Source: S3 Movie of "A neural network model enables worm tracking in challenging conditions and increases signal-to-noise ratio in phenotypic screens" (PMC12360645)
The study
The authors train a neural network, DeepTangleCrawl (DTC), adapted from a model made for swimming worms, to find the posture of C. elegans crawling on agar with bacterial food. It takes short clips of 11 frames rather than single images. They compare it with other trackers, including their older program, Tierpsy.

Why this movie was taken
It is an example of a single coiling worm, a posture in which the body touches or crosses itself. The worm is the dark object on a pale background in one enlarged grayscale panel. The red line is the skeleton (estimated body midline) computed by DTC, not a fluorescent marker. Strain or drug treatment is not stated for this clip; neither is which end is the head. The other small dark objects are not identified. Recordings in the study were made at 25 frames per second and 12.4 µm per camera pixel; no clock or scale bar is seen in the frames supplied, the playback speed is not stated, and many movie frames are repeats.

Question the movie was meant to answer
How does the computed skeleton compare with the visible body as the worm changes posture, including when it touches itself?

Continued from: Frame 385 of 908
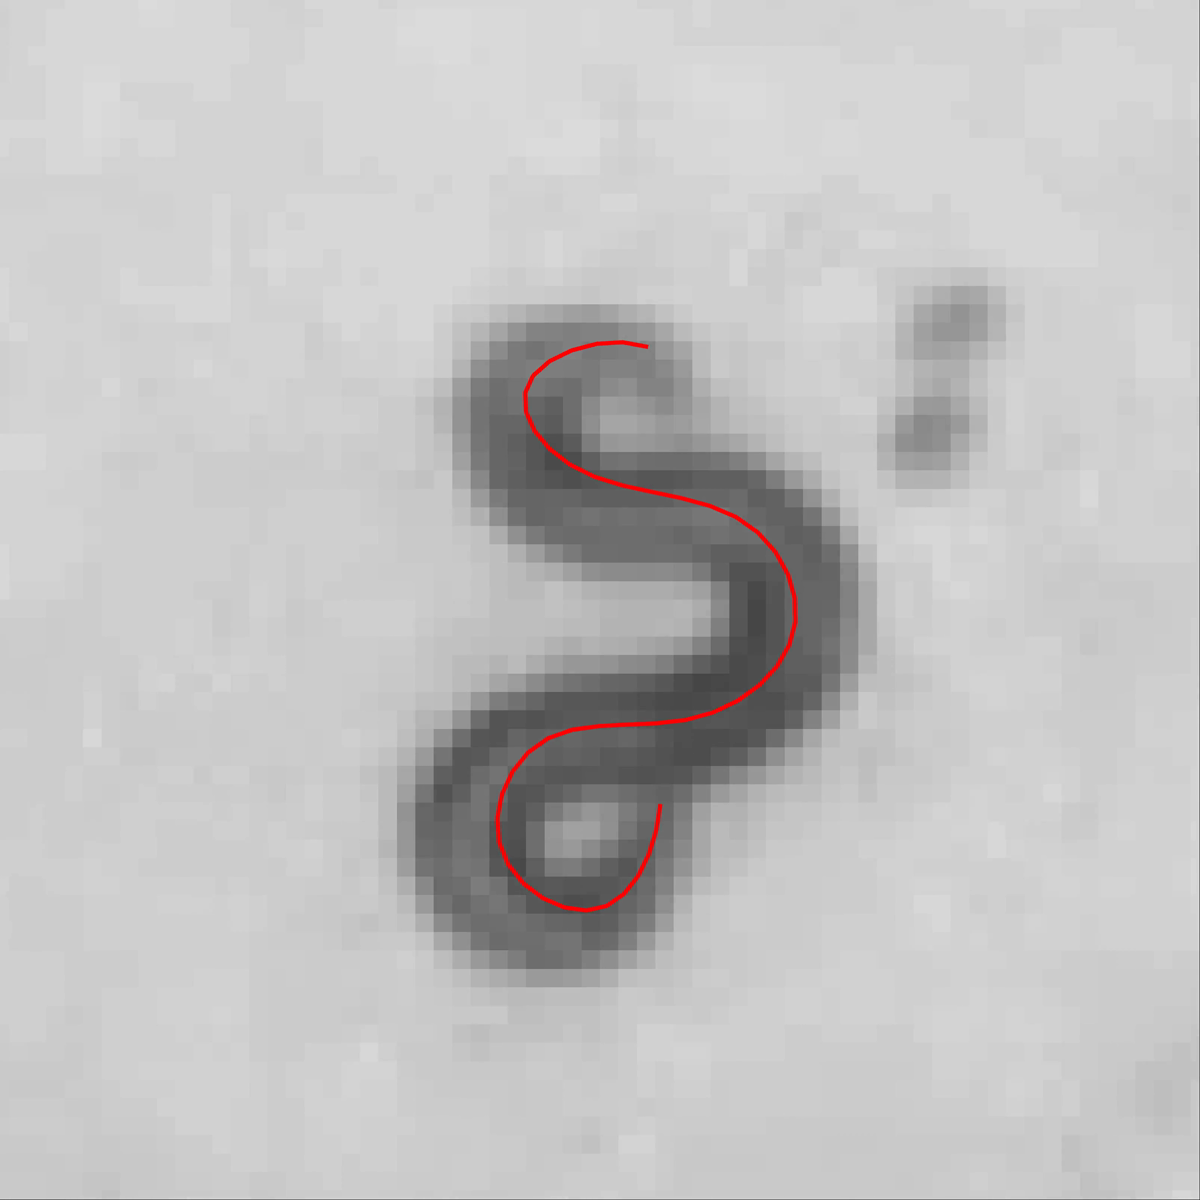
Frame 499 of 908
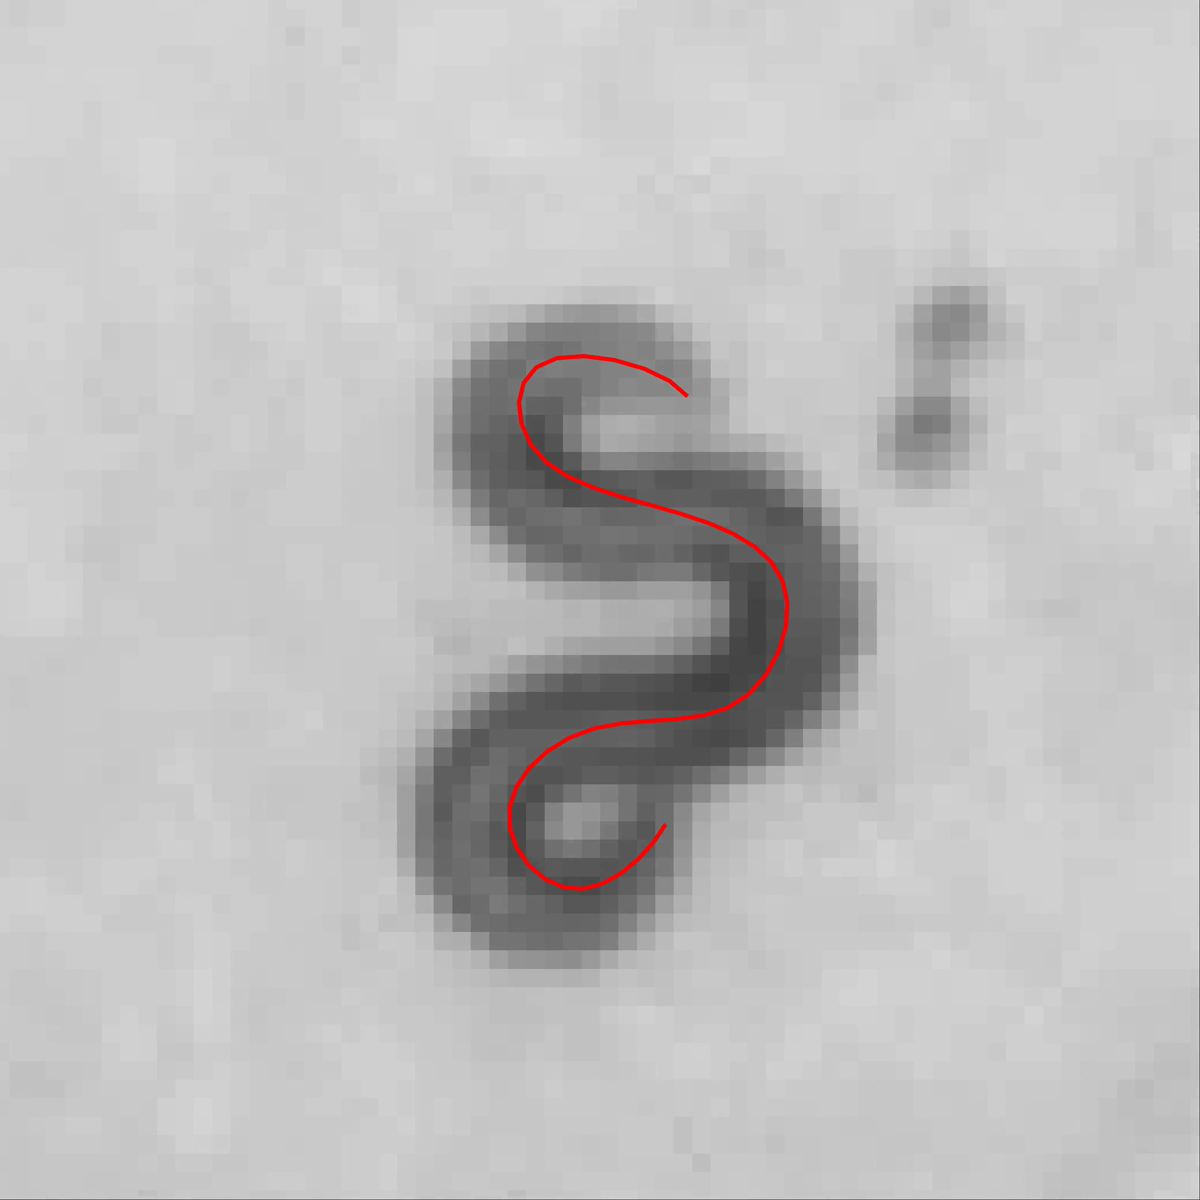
The worm unhooks its paler end again while the deep S is held almost still. The tip keeps its inward hook at first, then swings outward until it points away from the body, leaving a wider mouth of agar beside the neck. It then dips, extends and dips again by a fraction of a body-width. Inner-side muscle near the tip is probably relaxing and shortening in turn, independently of the bends behind it. These repeated local swings resemble the head movements of feeding *C. elegans* and strengthen the case for the paler end being the head, without proving it.

The neck's bulge holds its place, so its muscle is probably maintaining the bend rather than passing it on. The larger loop tightens only slightly: its base rises and its agar pocket shrinks, still without visible withdrawal of the darker end.

The skeleton extends along the opening tip but cuts its inner side and stops just short. At the loop it contracts more than the body does.

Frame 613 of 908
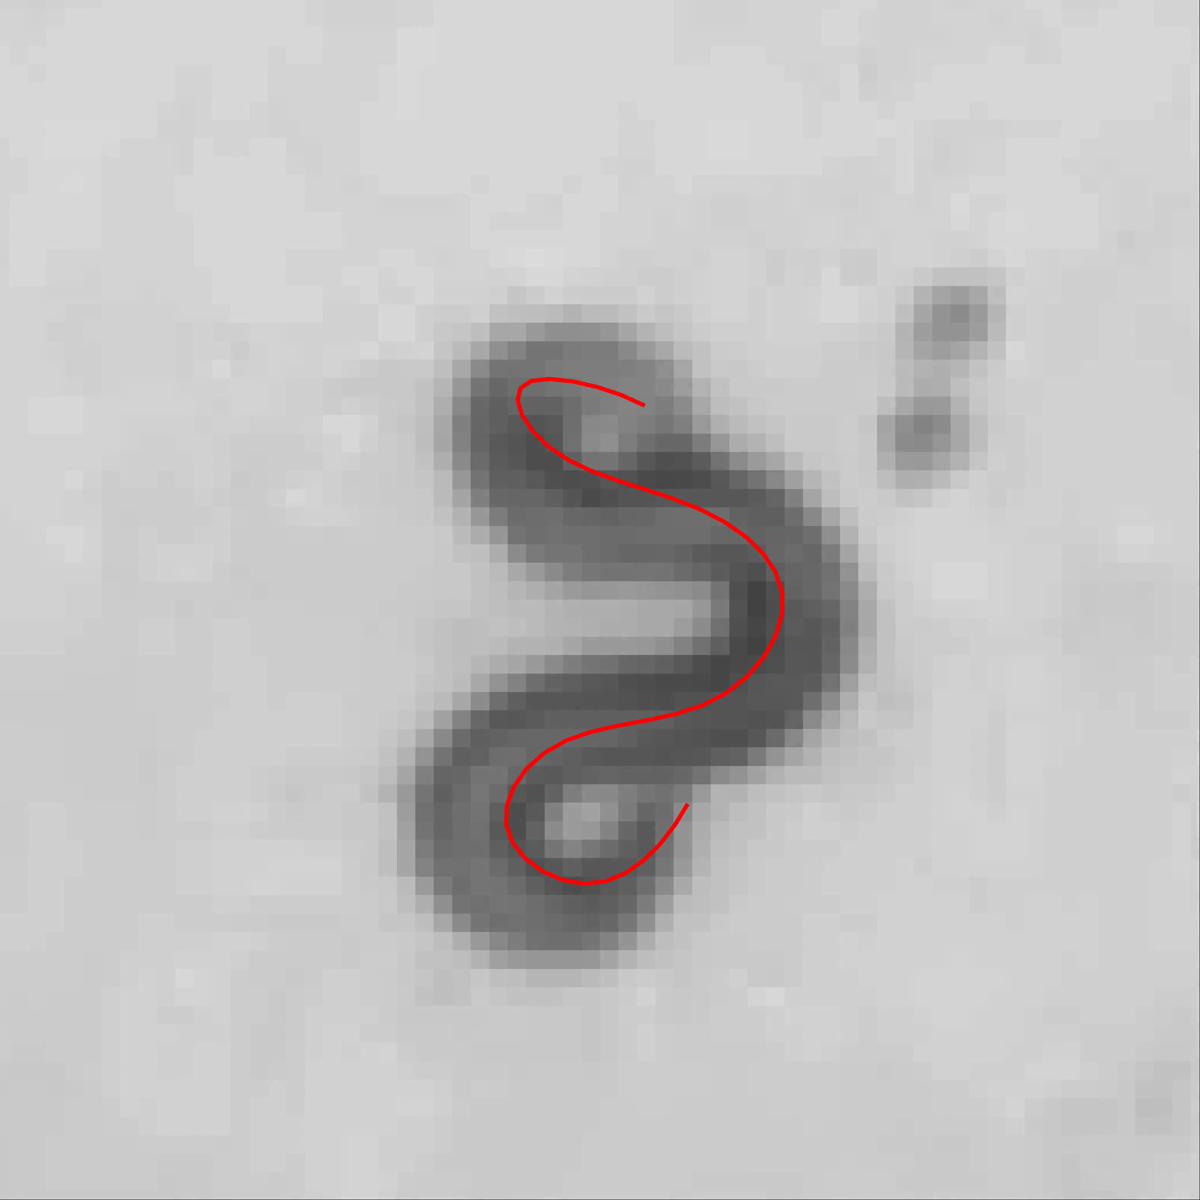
The worm curls its paler end inward again until it touches, or nearly touches, the neck, re-forming a small closed coil behind an otherwise steady body. The tip turns down gradually through the first half of the interval, closing the wide mouth of agar, and then holds there while the enclosed pocket shrinks to a small grey patch. Muscle on the inner side of this end is probably shortening again and then keeping its tension. The neck's bulge and the larger loop scarcely move, so this is another local swing, with no bend passing down the body. Repeated swings still fit a head, but holding the curl is less like brief foraging movements.

Soon after contact forms, the skeleton's free end retracts abruptly, pinching the hook and missing the downturned tip. It then partly recovers, pinches again and is recovering at the end. Its other end lengthens toward the larger loop's closure as the hook pinches and draws back as it recovers, although the body there shows no matching slide, so this is probably a tracking instability set off by the ambiguous contact.

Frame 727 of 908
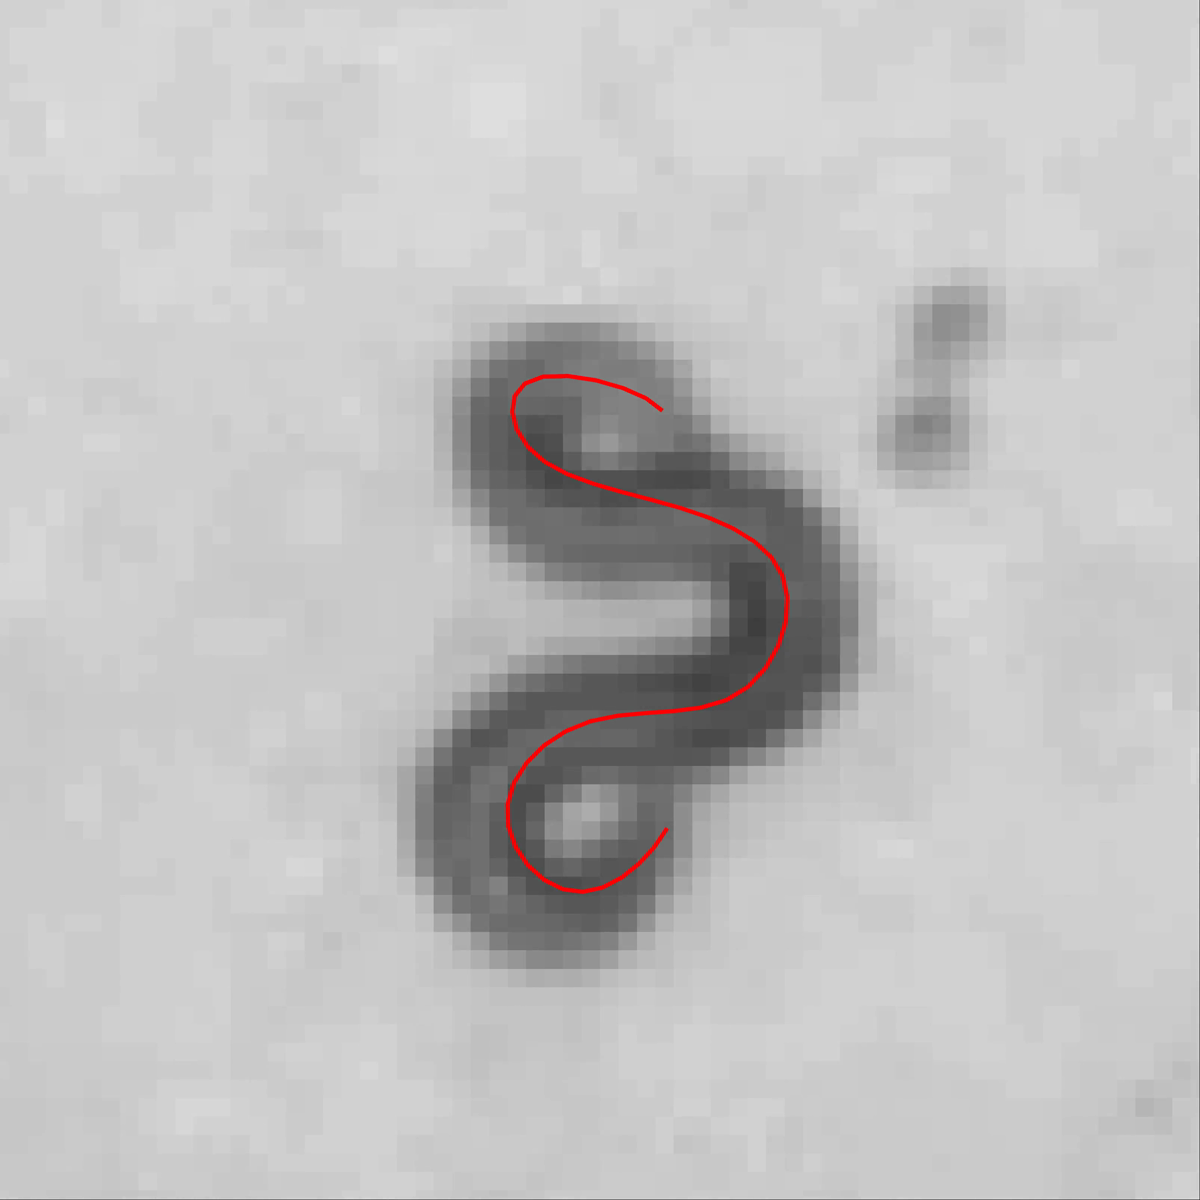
The worm holds its coiled S almost motionless, with the paler end still curled against or very near the neck and the larger loop closed. The bulge, both agar pockets and the deep notch keep their places to within flicker. Sustained muscle tone on each bend's concave side probably maintains the posture, although friction and the liquid film holding a worm to agar could help. The foraging-like swings of the paler end have paused, so this stretch adds nothing to the case for it being the head.

The skeleton is less stable than the animal. It first recovers a rounder hook and draws back at the larger loop, then briefly pinches the hook again and lengthens at the loop, and returns. These opposite changes at its two ends would look like the body sliding along its own curve, but the body does not slide. I previously linked this jump to contact forming; its recurrence during steady contact points instead to continuing ambiguity in the closed coils.

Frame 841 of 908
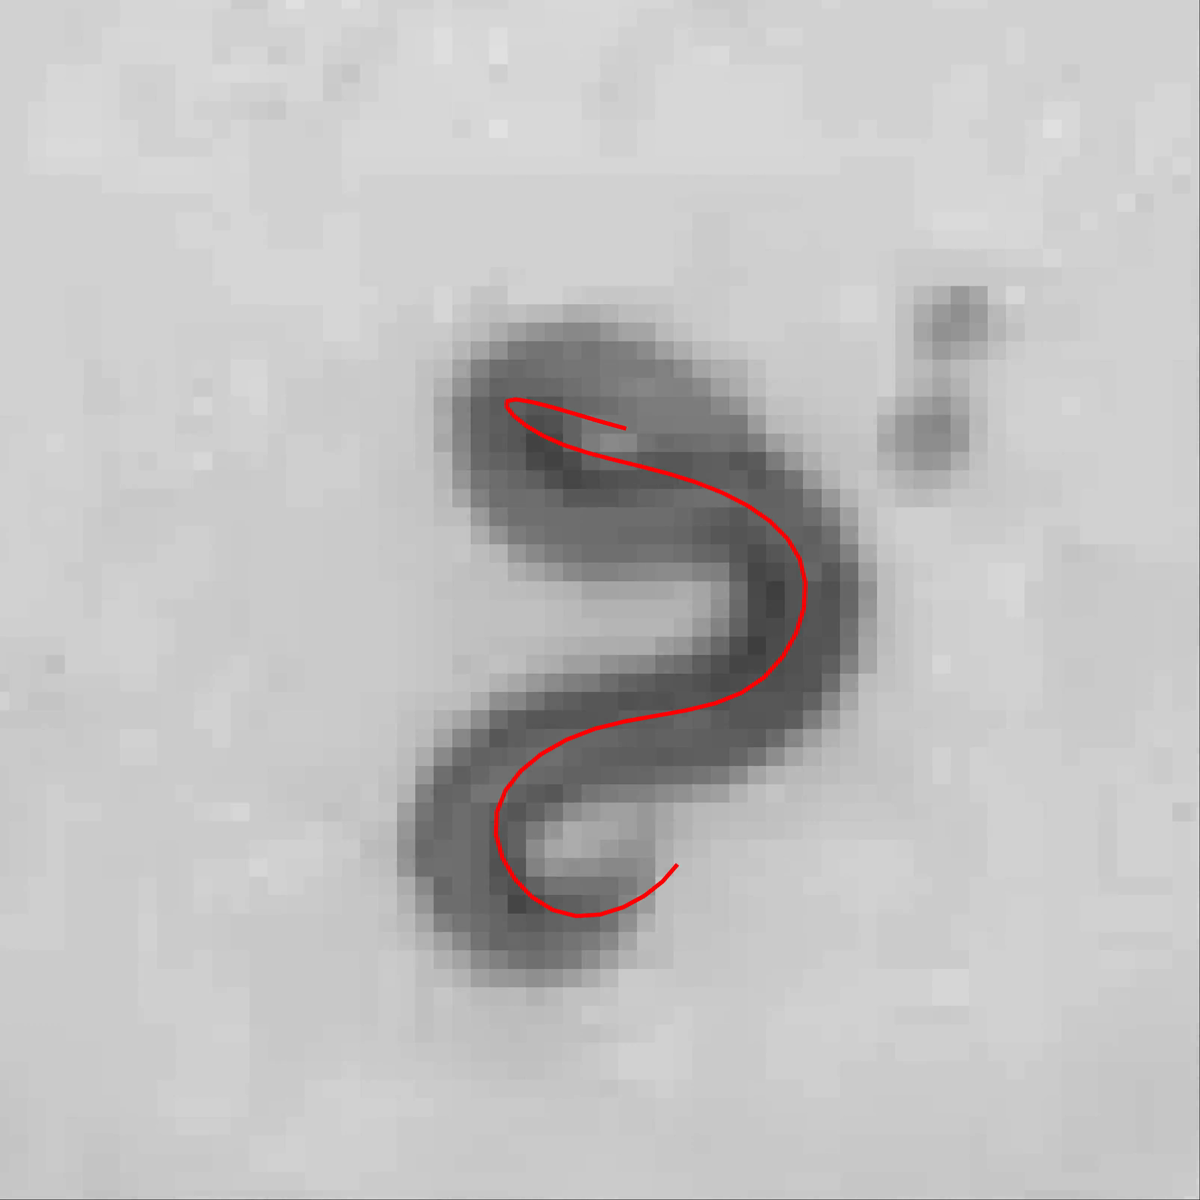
The worm breaks its long hold and begins to open the larger loop, mostly in the last part of the interval. The limb that closed this loop thins to a faint, tapered tip and pulls back from the neck, so its agar pocket gains a pale gap to the outside. Over the same stretch the paler end lengthens along the neck's shoulder, filling the notch where it used to stop. One end advances while the other withdraws, the S stays almost fixed between them, and the neck's bulge darkens as the darkest mid-body stretch comes into it. The body is therefore probably sliding a short way along its own curve, led by the paler end. Uncurling by muscle relaxation near the withdrawing tip could also contribute, but would not by itself move the dark stretch.

This would suit forward crawling if the paler end is the head. The other tip also looks pale once exposed, but mainly over its last 50–75 µm and on a narrow taper, whereas the paler end stays pale for about 150 µm, near the length of an adult pharynx. That favours the paler end as head without proving it.

The skeleton pinches the hook again well before the body moves, misses the advancing end, and finally overshoots the withdrawing tip onto bare agar.

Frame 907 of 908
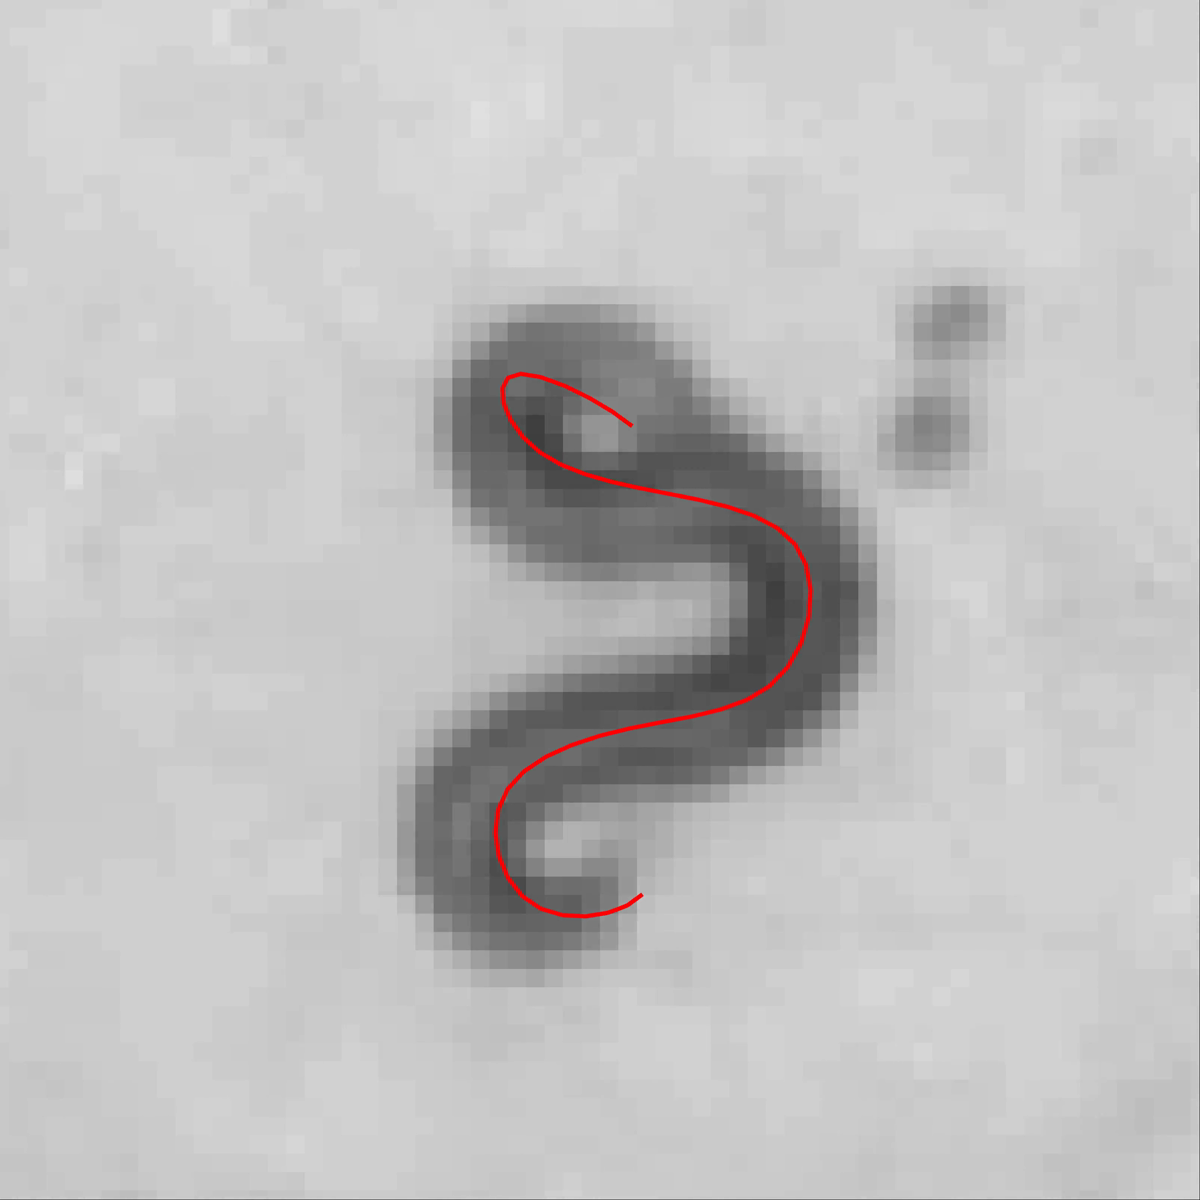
The worm keeps drawing the end of its larger loop away from the neck, while its paler end curls back into a rounder coil. The withdrawing tip shortens in small steps until a clear gap opens the loop's agar pocket. Gradually, the paler end pulls off the neck's shoulder, restoring the notch there, but still meets the neck. Its pocket widens and the coil's top moves outward by a small fraction of a body-width.

Body may still be sliding from the loop into the coil, with inner-side muscle turning the paler tip inward. But that tip no longer advances along the shoulder and the neck's bulge darkens no further, so the forward sliding has not clearly continued: local curling at each end could explain both changes. The S between barely moves, and which end is the head remains unproven.

The skeleton loses most of its overshoot at the withdrawing tip and rounds the pinched hook, but still cuts inside the coil and ends beside its pocket. It captures the overall posture better than the ends in contact.

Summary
*C. elegans* bends when muscle on one side shortens against the opposite relaxing side, in a pressurised body with an elastic cuticle. Crawling normally passes such bends along the body; this worm mostly formed and held them nearly in place. Playback speed is unknown and many frames repeat, so I give times as frame numbers.

At frame 1 one half was closed into a loop and the paler end hooked toward the same side. By frame 31 the paler tip had curled onto the body, making a second loop. Over frames 41–59 mid-body reversed its curvature, separating the coils, and the paler end came free. The counter-bend then grew into a deep S by frame 103, deepening again over frames 331–385. From then on the S changed little while the paler end uncurled (by 499), curled back into or near contact (by 613) and held (to 727). By frames 841–907 the other end had withdrawn, opening the larger loop. The worm never clearly crawled away, although its body probably slid about a tenth of its length along the held S. Muscle activity is inferred, and which end is the head remains unproven.

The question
The movie answers it partly. The skeleton follows the overall posture well where the body is separate from itself, staying within about 10 µm of mid-body at the neck's bulge (frames 73 and 385). It is weaker at the ends and in tight coils. It lies about one camera pixel (12 µm) inside the larger loop's outer flank, which could partly be a drawing offset. It overshoots the paler tip at frames 1 and 73, stops short at 385, and cuts inside the coil at 907. Its total length falls from about 915 µm at frame 1 to 755 µm at 613, while the body's midline, traced by eye, stays near 940–970 µm from frame 73 on; so the shrinkage belongs to the tracking, not the animal. While the worm held still, over frames 613–727, it changed shape at both ends without matching body movement. No skeleton is drawn in the double coil, from frame 31 through 59, so contact is not always followed. Hidden ends and the lack of an independent reference midline limit any accuracy figure; one clip cannot give an error rate.

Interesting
1. The paler end swings while the rest holds (frames 217–613). This could be head movement controlled partly separately from body bending. The local motion is clear. The end is pale for about 150 µm, close to the ~130 µm pharynx of a young adult (PMC4856095), so head identity is moderately likely. Higher-magnification imaging of the pharynx, with calcium imaging of head and body muscle, would test it.

2. The S persists with its main bulge at nearly the same place, mostly changing amplitude. Bend generation may continue while propagation is weak, or sustained muscle tone and agar friction may hold the posture. I am fairly sure of the persistence, not its cause. True timestamps, muscle calcium imaging and comparison with untreated wild type on the same agar would help; strain or treatment should be checked first.

3. The body seems to slide slowly toward its paler end through this nearly fixed track. Between frames 217 and 841 the midline from the paler tip to the neck's bulge lengthens from about 380 to 475 µm, the part beyond the bulge shortens by about 80 µm, and the darkest mid-body stretch moves from the limb beside the larger loop into the bulge. Curling at each end alone would not move that stretch. My confidence in sliding is moderate, because the ends are partly hidden and the tracing is by eye. It would be slow forward crawling if the paler end is the head. Marks along the cuticle or labelled muscle nuclei would test it: sliding should move mid-body marks too.

